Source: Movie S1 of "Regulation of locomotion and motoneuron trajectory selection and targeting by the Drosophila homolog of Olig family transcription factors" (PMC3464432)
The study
The authors investigate what Oli, the single Drosophila member of the Olig family of bHLH transcription factors, does in the nervous system. They generate flies lacking the oli gene and examine their behaviour, glia and motoneurons.

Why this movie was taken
It is the wild-type reference for larval behaviour, to be compared with a film of oli mutant larvae of the same stage. It shows a wild-type third-instar larva, free to move on a grape juice plate, filmed with a colour video camera on a dissecting microscope. There is a single panel in ordinary light. There is no fluorescent marker, so colours report nothing specific. The time between frames, playback speed and scale are not stated, and no clock or scale bar is visible in the frames provided.

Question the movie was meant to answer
How does a normal third-instar larva move over a surface, and what does its body do as it moves?

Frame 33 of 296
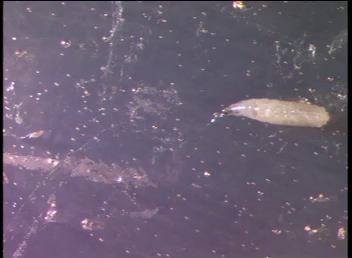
The animal is a wild-type third-instar *Drosophila* larva, which crawls without limbs. Its cuticle and fluid-filled body cavity act as a hydrostatic skeleton, squeezed by segmentally repeated body-wall muscles. From other work, motoneurons in the ventral nerve cord drive those muscles through glutamatergic synapses, and central circuits fire them segment by segment. In forward crawling, contraction starts at the tail and sweeps toward the head, while ventral denticle belts and the mouth hooks grip the substrate. Sensory neurons in the body wall help pace the wave, and head and thoracic bending redirects the animal. The film sets the normal standard for this output, against which larvae lacking Oli can be compared; because behaviour reads out the whole circuit, it cannot by itself locate a defect in motoneurons, glia or muscle.

Here the larva lies nearly straight, its narrow front drawn out to a dark tip, probably the mouth hooks, and bent slightly to one side. The abdomen is broad and blunt-ended, with faint segmental scalloping along its edge. The slender front suggests that the head is reaching forward, but the larva also tapers at rest, so one frame cannot give the direction of travel or the phase of a wave.

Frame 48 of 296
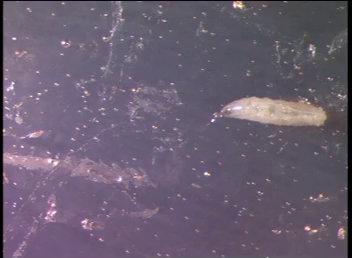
The larva is sending a wave of contraction headward through its front half, gathering its body toward the head. Along the scalloped edge, the bulges of the middle and front abdomen shift headward in turn, and each then stands still while the next one moves. The movement reaches the thorax late in the interval, where the slender front shortens and swells while the dark tip stays almost in place. The tail holds steady at first, then shifts slightly headward. This favours a head-first stride over simple head withdrawal, in which the tip would be pulled back.

The mouth hooks are probably anchored, so shortening of the longitudinal muscles in the front segments draws the body up to that grip; since body fluid barely compresses, the shortened segments bulge. In other studies of larval crawling, the tail and gut advance together as a new wave begins, so the small tail shift may be such a start. The muscles themselves are not seen, and with net travel still slight, a feeding-like pull on the mouth hooks is not yet excluded.

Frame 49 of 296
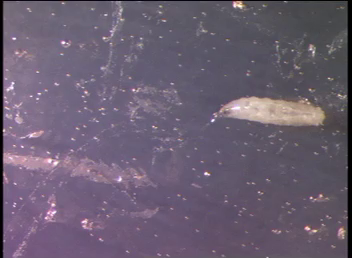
The larva is probably starting a forward stride: its two ends edge headward while the middle of the body barely moves. The tail advances a little further, continuing the shift seen earlier, and the head now slides slightly forward, so the mouth hooks have probably loosened the hold suggested before. The bulge behind the thorax and the dark patch in mid-abdomen stay nearly in place, so the rear is shortening rather than the whole animal gliding.

From other work, a forward crawl opens with tail, gut and head moving almost together, before the new contraction has passed through the abdomen. Contracting tail muscles push on viscera and fluid, which can carry force to the head ahead of the wave. The ends fit that pattern, though the gut cannot be followed clearly here. The head's advance makes a feeding-like pull less likely. The shifts are small, so a full stride remains to be shown.

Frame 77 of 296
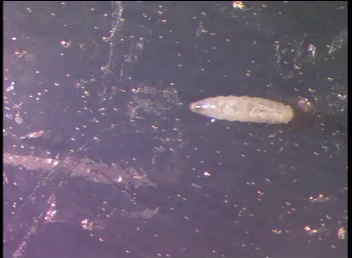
The larva is now clearly crawling forward, travelling a little over a quarter of its body length in two advances separated by a pause. In the first advance, head and tail surge together and the bent front straightens. This confirms the forward stride suspected before and rules out feeding-like pulling in place.

During the pause both ends stay nearly fixed while a wave crosses the body between them. Bulges along both edges step headward one after another, from rear to front, and each stands still before and after its turn, as expected if segments not in the wave grip the substrate. As the movement nears the thorax, which thickens behind the dark tip, the tail already creeps headward a few frames before the head and shortens the body by about 4%; the head's next reach is only beginning as the interval ends. A new contraction therefore seems to start at the tail while the last one is finishing in front. A model of larval crawling ties the tail's next advance to the wave's arrival at the head in the same way [PMC9199175]. The muscles and the grip itself remain inferred.

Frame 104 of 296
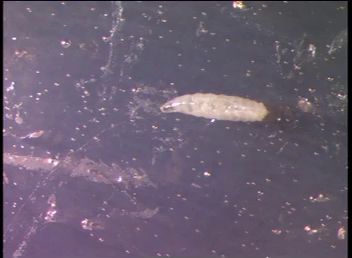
The larva repeats its stride, finishing one advance, pausing, then launching the next, for another quarter of a body length or so in total. This strengthens the case for a rhythmic crawling programme. As the first advance ends, the head is drawn out thin with its dark tip exposed. Both ends then nearly stop while the broad part of the body creeps headward and the slender thorax fills out behind the tip. Next the tail and head move forward almost together, by similar distances.

The thickening probably marks the wave's arrival in the front segments, where shortening muscles gather the thorax against a mouth-hook grip; the joint release of head and tail would then open the next cycle.

New here is a bend: the reaching head and thorax curve to one side while the abdomen keeps its line. Stronger longitudinal contraction on the inner side probably steers it, as in larval head casts, but whether the body follows into a turn is not yet shown.

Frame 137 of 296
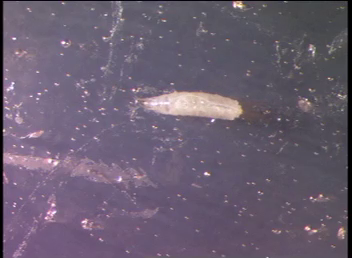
The larva completes one more forward stride, of about a fifth of its body length, and straightens out of its bend instead of turning. At first both ends nearly stop while the curved thorax fills out behind the dark tip. The tail then moves headward slightly before the head, shortening the animal a little, before head and tail surge forward together. This small lead fits a wave launched by tail contraction, with fluid and viscera carrying force to the head.

The thorax swings back into line with the abdomen as the head reaches out, so the asymmetric muscle drive suspected earlier was probably brief, more a sampling head sweep than a committed turn. The tail catches up last and then holds still, with the head drawn out slim.

In both pauses the rear abdomen becomes smoother-edged and a lengthwise line, probably a tracheal trunk, shows more clearly. Those segments are probably re-extending after the wave has passed, because the bulges farther forward are then stepping headward in their turn; lighting could contribute.

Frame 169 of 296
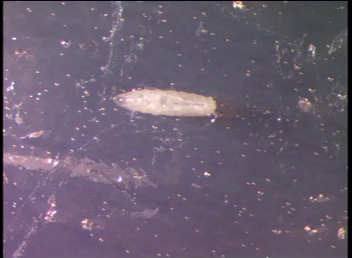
The larva completes another forward stride of about a fifth of its body length and is probably launching the next, now almost without bending. The similar stride length and repeated order of events suggest a stable rhythm, with surges about 24 frames apart, probably set by central circuits and paced by body-wall sensory feedback.

Head and tail first stay nearly fixed while the bulges along the abdomen step headward in sequence and the thorax fills out as this wave reaches the front segments. The tail then leads slightly, shortening the body, before both ends surge and the thorax lengthens into a slim reach. The thorax refills against an almost stationary tip, and the tail again starts ahead of the head. These leads strengthen the idea that each cycle is launched by tail contraction.

With the thorax aligned to the abdomen throughout, longitudinal muscles on the two sides are probably driven nearly equally. The probable tracheal line again sharpens in the rear during the pauses, but stays visible as the tail restarts, so it is a poor guide to segment relaxation.

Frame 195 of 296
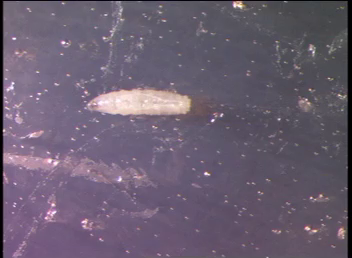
The larva completes the stride that was starting and launches another, again covering about a quarter of its body length in all, but this time it makes a small course correction. As head and tail move forward, the slim thorax reaches out and curves to one side by about 15 degrees. The head tip then stays almost fixed while the tail holds, a wave of bulges steps headward through the abdomen, and the thorax thickens as it arrives. The tail next creeps forward slightly before the head, as in earlier strides, before both ends advance and most of the bend disappears.

Unlike in the earlier sweep, the head does not swing back. The thorax and abdomen come into line behind its new position, turning the body axis by a few degrees. Probably, stronger longitudinal contraction on the inner side aimed the head, the mouth hooks held the new spot, and the next wave pulled the body up to it. Passive straightening could contribute. Steering thus seems to be layered on the crawling rhythm without stopping it, although muscle activity and grip remain unseen.

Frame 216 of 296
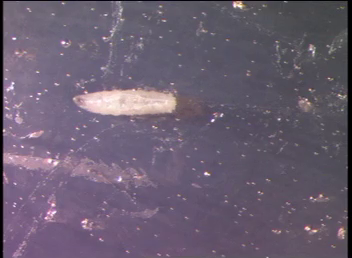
The larva finishes its stride with a quick head-first reach, pauses while a wave crosses its abdomen, then starts the next cycle from the tail. In the surge the head advances farther than the tail, so the body lengthens and the thorax becomes slim. The front also swings past the midline, to the side opposite the last bend, by about 5 degrees.

Both ends then almost stop while the abdominal bulges step headward in turn. Much of the thorax's thickening comes only as this movement reaches the front, when the tail is already creeping headward against a nearly fixed head tip and the body is shortening by about 4%. Front contraction therefore probably overlaps the next tail contraction, and fluid pushed forward from the tail may help swell the thorax.

The new curve is mostly held through the pause, as expected if the mouth hooks fix the head, while the abdomen's axis drifts by a degree or two, still toward the side of the earlier correction. This reach therefore looks like a small head sweep that the body is not following. In other work, crawling larvae make such low-amplitude head casts without interrupting a run [PMC3923145]. A brief left-right imbalance in longitudinal muscle drive would explain it, though neither the muscles nor the grip is visible.

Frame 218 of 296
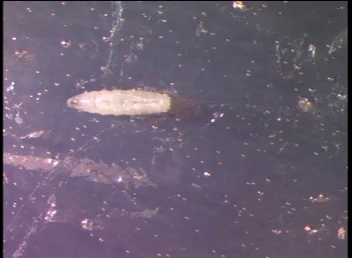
The larva now commits to the stride that its tail began, confirming the start suspected in the last note. Head and tail slide headward together by similar amounts, about 6% of body length, so the animal neither shortens nor lengthens appreciably. The tail's earlier lead has given way to joint movement of both ends.

The mid-abdomen appears to lag: its markings and scalloped edge stay almost in place while the rear closes up behind it and the thorax starts to extend. The middle segments are therefore probably still gripping the substrate as tail muscles contract. This fits the visceral piston described in other larvae, in which the gut and fluid carry the tail's push to the head before the body-wall wave reaches the middle. Here the gut's own movement is not clear, and simultaneous release of the mouth hooks is inferred. As the head moves, the slight curve of the front swings back into line, so it is dropped rather than carried into a turn.

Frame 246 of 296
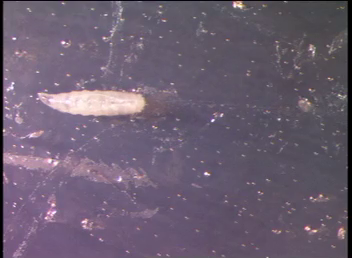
The larva finishes one stride and surges into the next, again covering about a quarter of its body length in all. The head first outruns the tail and draws the thorax slim, probably as fluid and viscera pushed from behind extend relaxing front segments.

During the pause, the bulges along the abdomen step headward in sequence and the thorax begins filling out while both ends are still. It rounds further as the tail creeps headward against an almost fixed tip, shortening the body by a few percent. This repeated tail lead supports an overlap between cycles: front segments probably still contract on the mouth-hook grip while tail muscles start the next wave. Head and tail then surge together.

As it reaches out, the thorax curves to the side opposite the slight tilt of the preceding reach, while the abdomen keeps its line. Longitudinal muscle drive has probably become stronger on the new inner side, so bending can differ from stride to stride without interrupting the rhythm. Whether this becomes a turn remains open.

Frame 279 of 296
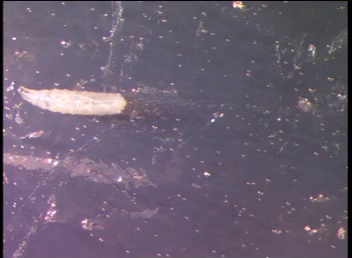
The larva completes another forward stride, weaker than those before, and begins to turn gently. From one pause to the next it gains only about 15% of its body length instead of about a fifth; both ends move more slowly, and the cycle lasts slightly longer. A wave of bulges still crosses the abdomen from rear to front during the first pause, and the thorax fills out into a blunt cone as it arrives. Both ends then surge together while the front is still full, and the thorax slims only late. The front segments are probably carried forward still shortened, with mouth hooks released, and re-extend afterward.

The tail's lead is hardly detectable this time, so it differs between strides; near-simultaneous movement still fits force carried through viscera and fluid.

The thorax partly straightens during the pause, then bends again to the same side as the preceding reach, tilting the body axis by a few degrees. Repeated one-sided longitudinal muscle drive probably lets small steering biases add up across strides. Whether the bend also weakens the stride cannot be told, since an equally strong earlier bend left stride length unchanged.

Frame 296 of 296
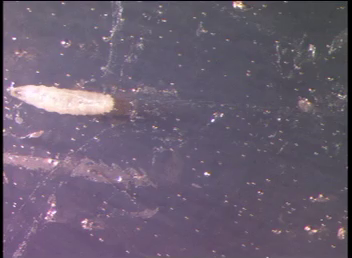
The larva pauses, then launches another forward stride, and the bend of the last reach becomes a shallow turn. The head tip first draws back by about 3% of body length and then holds while a wave steps headward along the abdomen and the thorax fills out. Front longitudinal muscles are probably shortening as the mouth hooks settle into a grip. The tail then creeps headward before the head moves, and the body shortens by about 5% in all before both ends surge. The tail lead is visible again, so it appears to vary in size between strides. This still fits a tail-started wave, with viscera and fluid carrying force forward.

During the surge the front's bend shrinks from about 15 to 6 degrees as the abdomen lines up with the head's new direction, turning the whole body by two to three degrees. The steering bias therefore persists across strides, as suspected. The film ends mid-stride, with net advance so far about a tenth of body length. It has shown a repeated head-first crawl with a visible rear-to-front wave in each cycle, small steering adjustments and no reversal; muscle and circuit activity remain inferred.

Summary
The larva crawls as a limbless hydrostat: body-wall muscles squeeze a fluid-filled cavity, and from other work, motoneurons and central circuits drive them in a tail-to-head wave. The earliest frames show little net travel (33–49), but repeated forward strides were clear by frame 77. Over frames 33–296 the larva makes ten strides and begins an eleventh, about 24 frames apart, travelling about two body lengths. Each stride covers about a fifth of the body, as reported for other third-instar larvae (0.7 mm in a 3.5 mm animal) [PMC9199175].

Each cycle alternates a near-stop with a surge. While both ends are still, bulges along the body edge step headward one after another from rear to front, each standing still outside its turn: the peristaltic wave. The thorax thickens as the wave arrives behind an almost fixed head tip, probably as front muscles shorten against a mouth-hook grip. The tail has usually begun to creep headward by then (for example before frames 77, 195, 216 and 296), so one wave starts as the last finishes. Both ends then surge and the thorax slims. Around frame 218 the mid-abdomen lags behind both moving ends, as expected if viscera and fluid transmit the tail's push.

Bends come and go within this rhythm: one straightens by frame 137, another turns the axis slightly (195), a small opposite sweep is dropped (216–218), and a shallow turn develops over frames 246–296.

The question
A normal third-instar larva moves head-first by regular strides. In each, a contraction wave runs from tail to head while most segments stand still, then head and tail advance together. It steers with small bends that do not stop the rhythm, and no sustained pause or reversal appeared. The film's opening title names the larva as wild type.

The movie answers this clearly for whole-body movement and for the order of segment steps: frames 58–77 show the wave crossing the body, and frames 104, 169 and 218 show travel and joint movement of the ends. It answers only partly how the body does it, because muscle activity, hook grip, gut movement and circuit activity are not seen. With one larva and no stated time or scale, it gives neither absolute speed nor normal variation, and the mutant comparison lies outside it.

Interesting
1. The tail's lead varies, from three or four frames with several percent shortening (before 77 and 216) to hardly detectable (265–279), where the stride is also slower and shorter (about 15% of body length). Other work finds that the time between waves is the most variable part of the cycle [PMC10409504], so the timing of front contraction, tail restart and visceral coupling may shift between strides. I am fairly sure of the variation, less of the cause. Calcium imaging of muscles with labelled gut, at known frame rate, would test it.

2. Bends mostly change during surges, when the head moves, and are held or slowly relax during pauses. Bends on successive reaches to the same side add up to a shallow turn (246–296), whereas others are cancelled (104–137, 199–218). The mouth-hook grip may store each steering choice until the next release, and a bias might persist for several strides, but so few bends could be chance or a response to the surface. Tracking many larvae on uniform agar and testing bend-to-bend correlation would decide.

3. A pale surface deposit ahead of the larva at frame 77 is much reduced after it passes (296), with faint lines along its path. Denticles and cuticle may scrape or wet the substrate. I am fairly sure of the disturbance, unsure of the mechanism. Side-view or contact imaging, comparing denticle-defective larvae, could test this.

